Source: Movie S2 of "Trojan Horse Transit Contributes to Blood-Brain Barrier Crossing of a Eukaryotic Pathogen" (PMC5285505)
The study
The authors use cell-culture models of the human blood-brain barrier to ask how the fungal pathogen Cryptococcus neoformans gets across it, comparing free fungi with fungi carried inside human phagocytes.

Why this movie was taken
It is part of the live-cell imaging of fungus-loaded phagocytes placed on brain endothelium. Primary human blood monocytes that had taken up wild-type C. neoformans (KN99α) were sorted and added to a monolayer of human brain endothelial cells (hCMEC/D3) on a soft collagen-coated polyacrylamide gel. Four panels: top left, green (DFFDA dye, the monocytes); top right, red (fungi, apparently mCherry-expressing); bottom left, transmitted light (DIC), which also shows the unlabelled endothelial layer; bottom right, merge. Arrows mark cells or sites the authors point out. The printed clock runs from 00:00 to 07:58, read as hours:minutes; the methods give one image per minute, but the frame count suggests about 2 min per movie frame. No scale bar is visible in the frames seen.

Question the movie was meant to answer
What do the loaded monocytes, the fungi inside them and the endothelial layer do over time when in contact?

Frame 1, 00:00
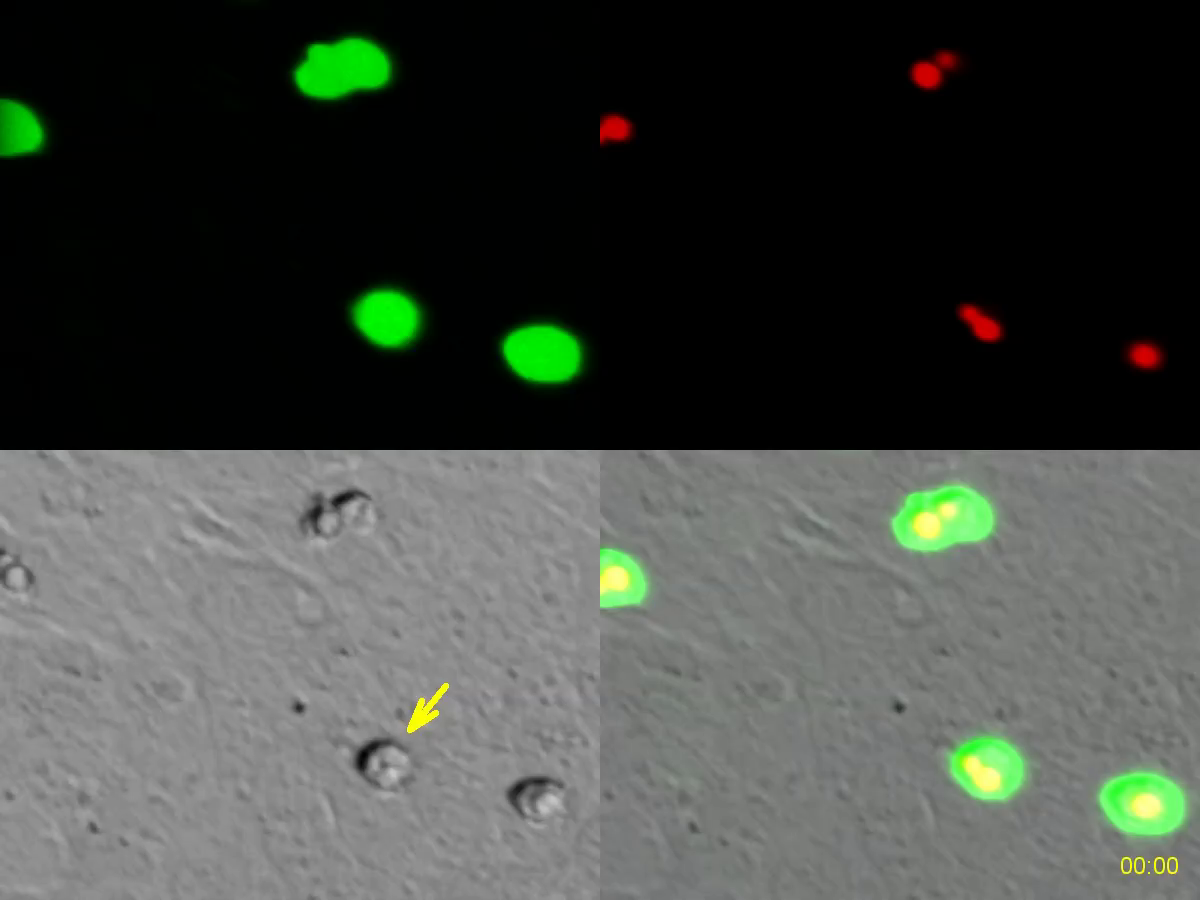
Human monocytes carrying live *Cryptococcus neoformans* sit on a sheet of brain endothelium, a reduced model of the blood-brain barrier. In vivo, endothelial cells joined by tight junctions restrict passage into the brain. Monocytes can normally cross vessel walls by rolling, adhering, spreading, crawling and then squeezing between or through endothelial cells. A fungus inside one could ride along as in a "Trojan horse", but it could also bud within the phagosome, leave by non-lytic expulsion, pass to another cell or kill its host. The soft collagen gel gives a migrating cell compliant material beneath the endothelium. The movie can separate these fates by asking whether monocyte and fungus move together or part.

At the start, the monocytes are compact and rounded, with strong DIC relief, so they probably rest on top of the endothelium and have barely spread. Retained DFFDA suggests intact membranes. Fungal mCherry lies within every monocyte outline, consistent with sorting for loaded cells, though overlap alone cannot prove internalization. The arrowed monocyte holds a large and a small fungal body joined end to end, perhaps a mother with its bud. Two other monocytes touch each other. The endothelium looks flat and continuous, with no obvious gaps, though DIC cannot show whether its junctions are tight.

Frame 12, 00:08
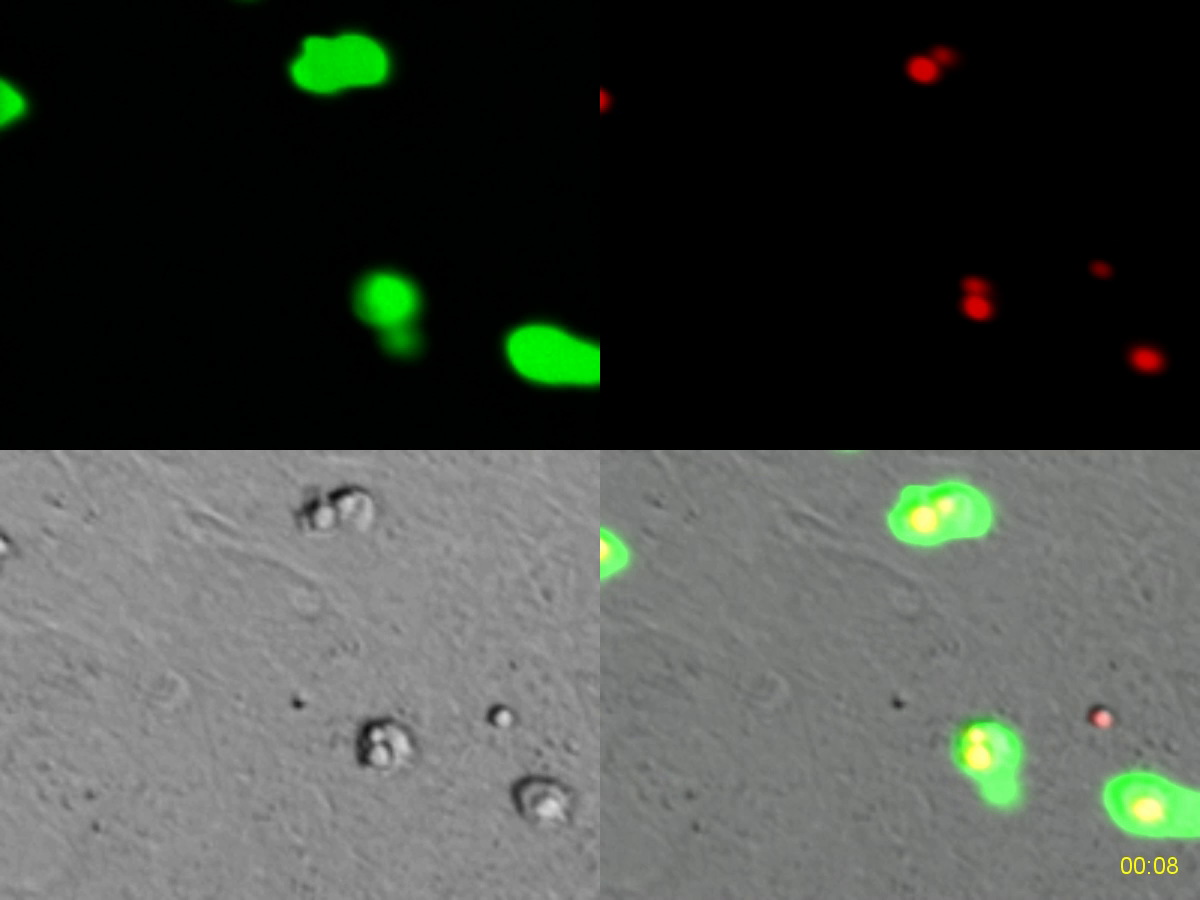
The monocytes are waking up on the endothelium: several polarize within minutes. By 00:04 the arrowed cell has pushed out a lobe on one side, and by 00:08 the lobe persists while its DFFDA signal is dimmer and blurred. The neighbour nearest the field edge stretches into a broad extension. Neither extension stands out in DIC, so both are probably thin, actin-driven protrusions, spread over the endothelium or probing into or under it; these views cannot tell which.

The fungi remain passive cargo. In the arrowed monocyte the joined pair swings round but stays in the cell body, away from the lobe, as expected if bulky phagosomes follow while cytoplasm leads. The monocyte at the opposite edge is leaving the field with its yeast. The touching pair barely moves.

A small mCherry-positive, DFFDA-negative body also appears, probably a free yeast drifting in, since the nearby monocytes still hold theirs. No gap has opened in the endothelium.

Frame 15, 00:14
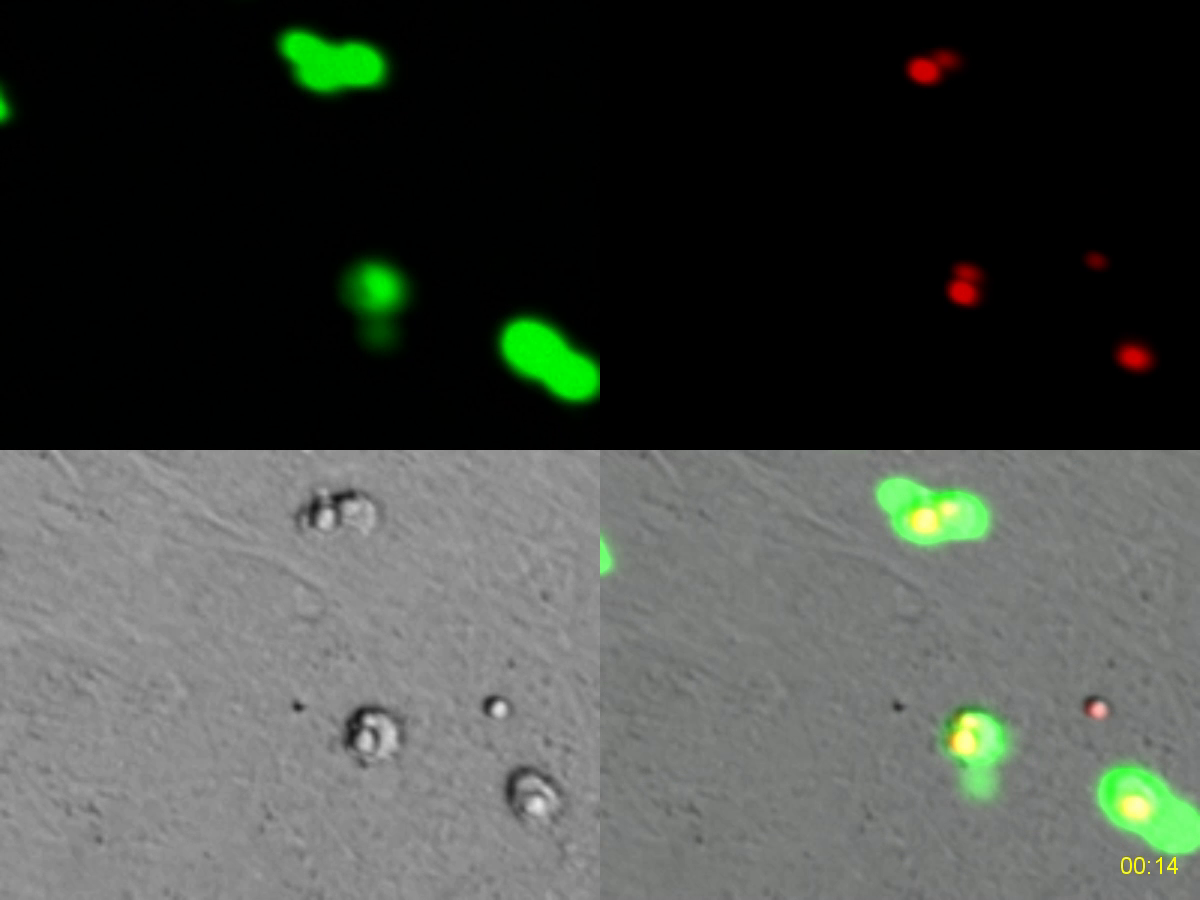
The monocytes keep protruding while their fungi stay in the rounded cell bodies. One of the touching pair, nearly still before, now pushes out a blunt lobe, obvious by 00:12, while both fungi hold their places. The monocyte at the field edge becomes dumbbell-shaped, its yeast in the rounded part. These lobes retain DFFDA, so cytoplasm fills them, yet DIC barely shows them: probably actin-driven spreading close to the endothelium. The waist might mark a constriction at a junction, but it does not establish crossing.

The arrowed monocyte's body and joined fungi shift away from its lobe, so my earlier suggestion that cytoplasm leads is doubtful here; the lobe may be an adhesive tail. The free yeast, which cannot crawl, shifts in a similar direction, so part of this movement may be passive drift. The arrowed cell's DFFDA keeps dimming, especially in the lobe, though its neighbours' does not; dye loss, thinning or a focus change could explain it. No fungus has visibly escaped and no endothelial gap has appeared.

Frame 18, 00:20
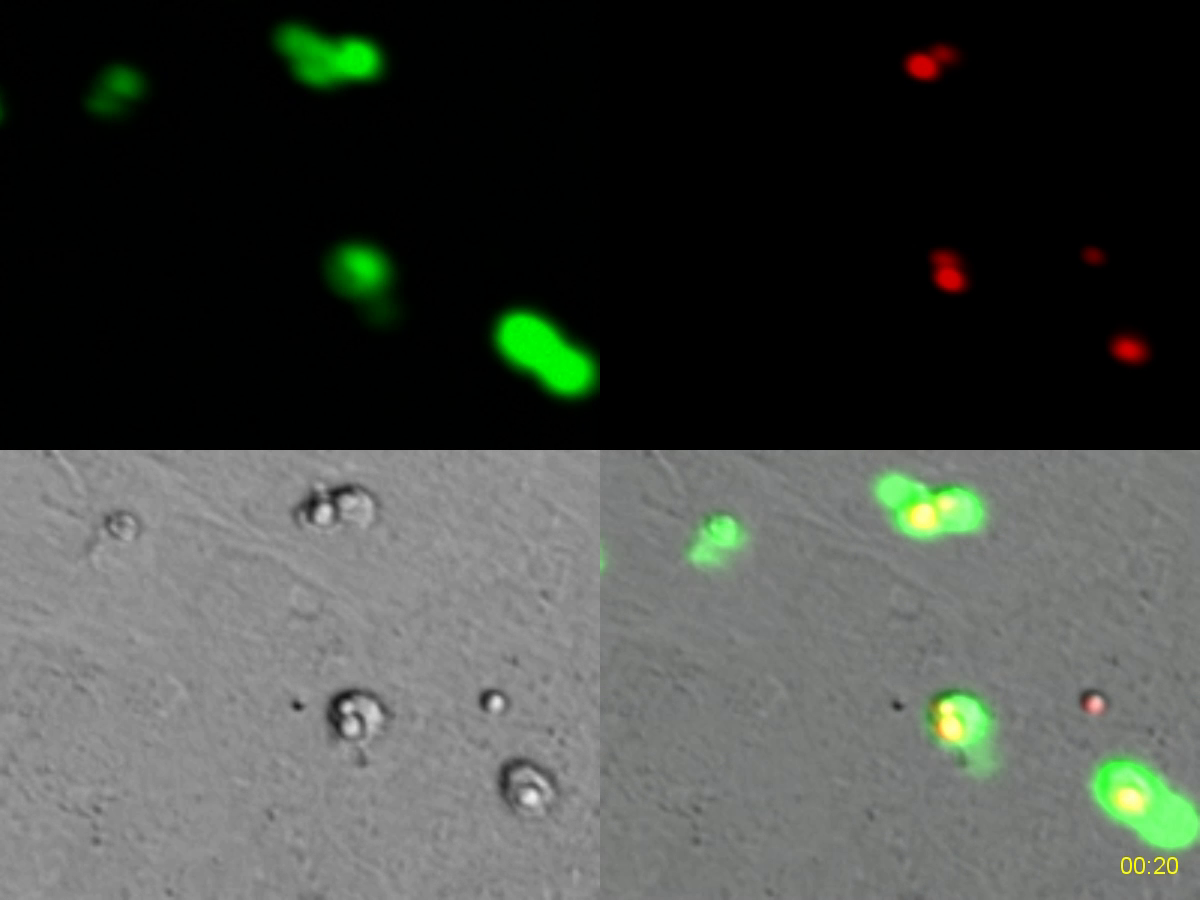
The arrowed monocyte is now crawling and taking its joined fungi with it. Its cell body shifts by roughly a third of its diameter, clearly more than the free yeast or the touching pair, so drift cannot account for all of it. The faint lobe trails and swings round behind the body, which supports an adhesive tail (uropod) over a leading front. The fungi turn slightly but stay inside the DFFDA outline: they are being carried, with no sign of expulsion.

Between 00:16 and 00:18 another DFFDA-labelled cell appears away from the field edge, probably settling from the medium. It has a small round body with a pale lobe and no detectable mCherry, so it may be an unloaded monocyte or a cell fragment.

DFFDA dimming now affects the lobed member of the pair too, so it is not peculiar to the arrowed cell; thinning, bleaching or dye loss all remain possible. The dumbbell-shaped monocyte keeps its waist, with its yeast still in the rounded part. The endothelium still shows no gap, and nothing has demonstrably crossed.

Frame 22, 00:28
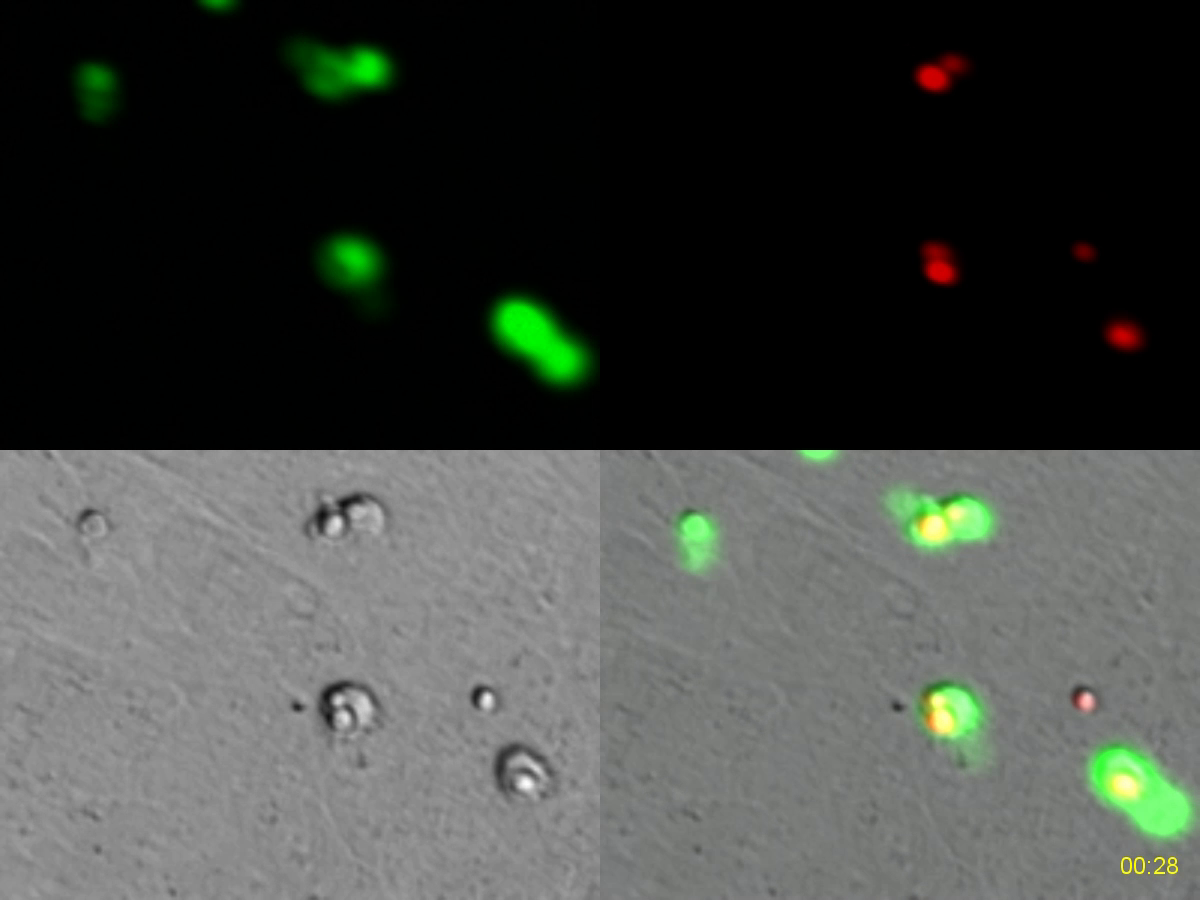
The monocytes are now moving independently over a still endothelium, each keeping its fungal cargo. The touching pair shifts as a unit away from its lobe, opposite to the free yeast and the arrowed cell, so no single drift explains all the motion. That lobe fades steadily while the rounded bodies stay bright with DFFDA, which suggests it is thinning or retracting as a trailing, adhesive tail, though dye loss or a focus change is still possible. The dumbbell-shaped cell also shifts roughly away from its yeast-free lobe and keeps its waist.

The arrowed monocyte has slowed: it now moves little more than the free yeast, so this small step could be passive. The small DFFDA-labelled cell without detectable mCherry travels farthest, about one body width, while its pale lobe lags and swings round, as if partly anchored. Carrying no visible yeast may make it more mobile, but one cell cannot show that. No fungus has left its host, and no crossing is evident.

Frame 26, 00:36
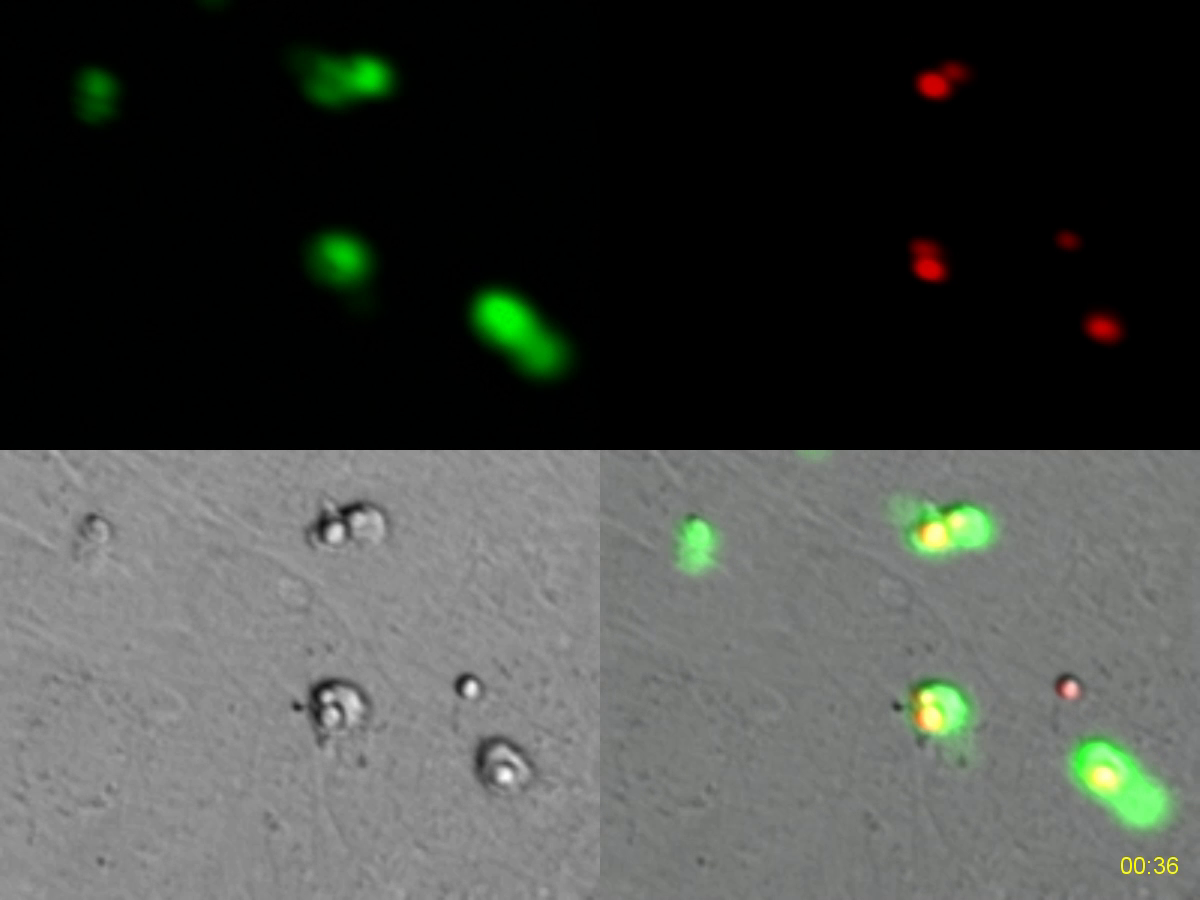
The dumbbell-shaped monocyte is now travelling as one piece, with its yeast still inside. Over eight minutes its body, waist and lobe all shift steadily by about a third of the body's width. A lobe wedged in an endothelial junction should have stayed put, so this weakens my earlier suggestion that the waist marks a constriction there.

The lobe loses DFFDA signal from about 00:32, while the connected body stays bright. Dye leaking from the whole cell should dim both, so the lobe is more likely thinning, withdrawing or leaving the focal plane.

Active crawling is not proven: the free yeast moves almost as far in a similar direction, and the arrowed monocyte less far, so fluid drift could contribute. Yet the touching pair edges a different way and the small cell without detectable mCherry barely moves, perhaps because these two hold on more firmly. The endothelium stays still and without visible gaps, and no fungus has left its host.

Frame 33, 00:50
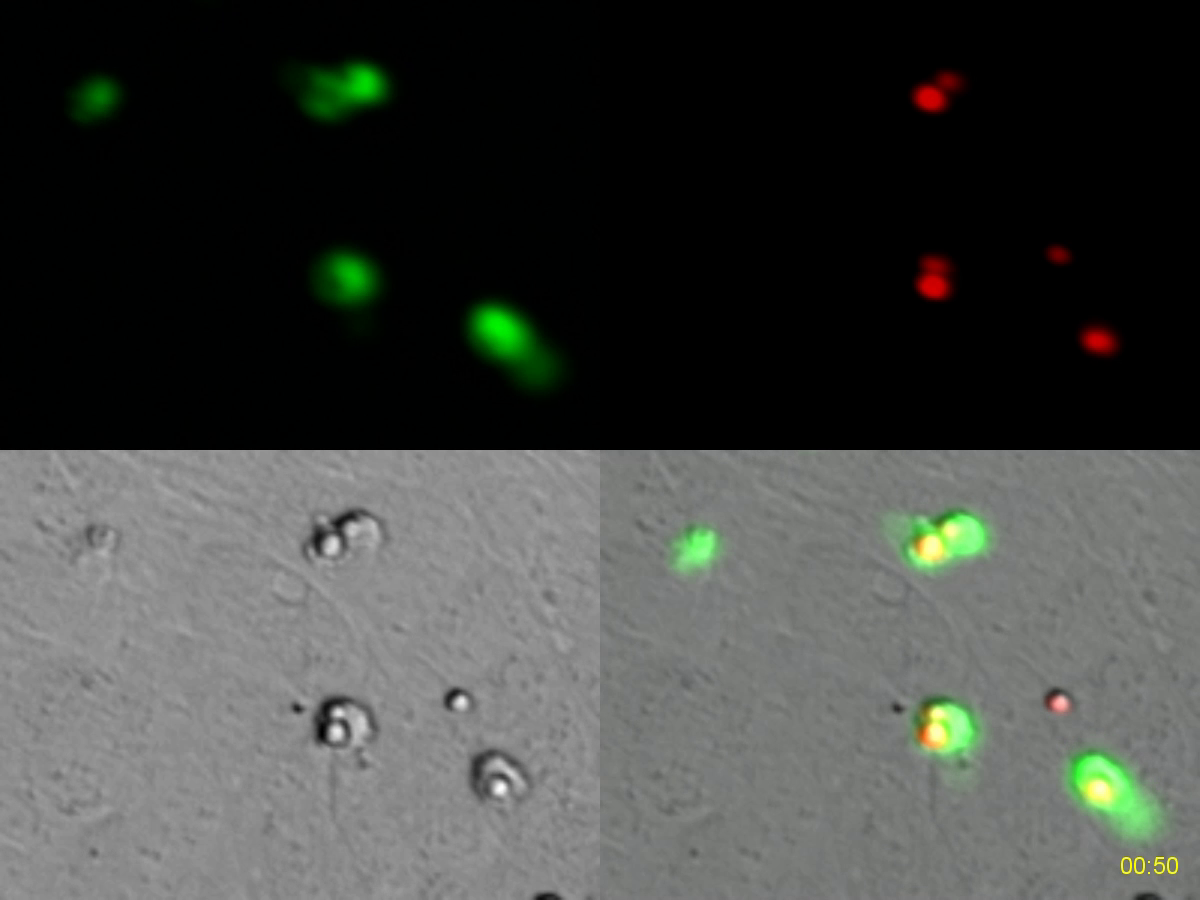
The monocytes now shift the same way across a fixed endothelium, mostly after 00:40, so a current probably pushes loosely attached cells. The arrowed monocyte travels farthest, about a third of its diameter, while the touching pair and the dumbbell-shaped cell make smaller, similar moves, as does the free yeast. From 00:46 a larger mCherry-positive, DFFDA-negative body, probably free *Cryptococcus* with a bud, sweeps past far faster in roughly this direction. It came in from beyond the field, so it is no evidence of escape from these monocytes. Their much slower travel suggests that adhesion holds them, with slow rolling or crawling still possible.

The arrowed cell's faint lobe now lies on its advancing side, so my earlier tail (uropod) interpretation looks doubtful.

The dumbbell-shaped cell's lobe keeps dimming and narrowing while its body stays bright, supporting local thinning or withdrawal. The small cell without detectable mCherry rounds up, barely moving. Every fungus stays in its host, and neither crossing nor an endothelial gap is evident.

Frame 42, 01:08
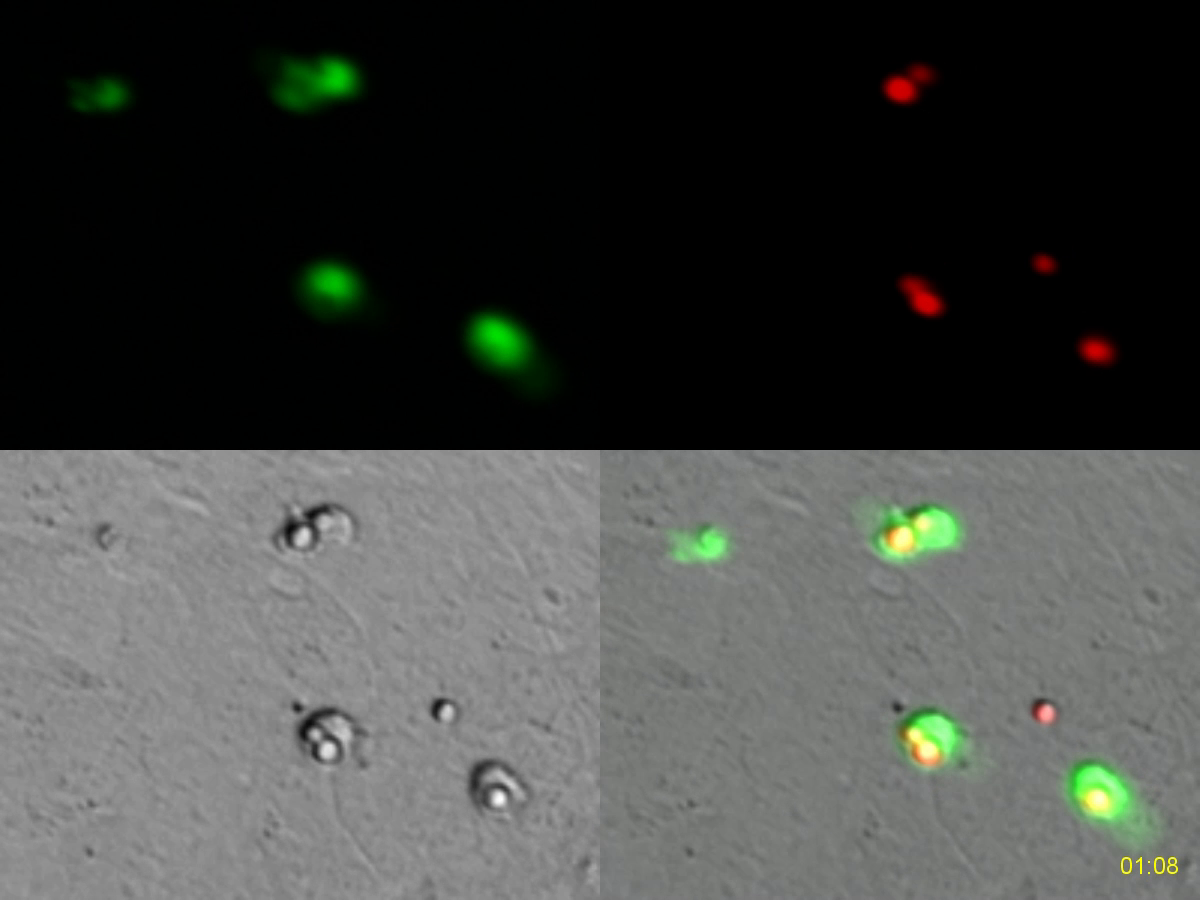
The touching pair is now probably crawling. Both monocytes and their fungi travel steadily as a unit by just over half a cell diameter, toward the pair's faint lobe. That lobe may now be a leading edge, which corrects my reading of it as a trailing tail. The pair outpaces the free yeast and diverges from the dumbbell-shaped cell's path, so one common current no longer explains everything, though the arrowed monocyte still moves almost exactly with the free yeast.

Inside the arrowed monocyte the joined fungi pivot, mostly at 00:56–00:58, and the larger ends near the cell's edge. The phagosome may be turning, or the whole cell rolling. The fungi remain joined and associated with the DFFDA-positive cell, so this is not expulsion.

The dumbbell-shaped cell's lobe has nearly faded while its body stays bright, as expected of local withdrawal or thinning. The small cell without detectable mCherry pushes out an irregular lobe by 01:06, perhaps a protrusion or a bleb. The endothelium shows no gap, and no crossing is evident.

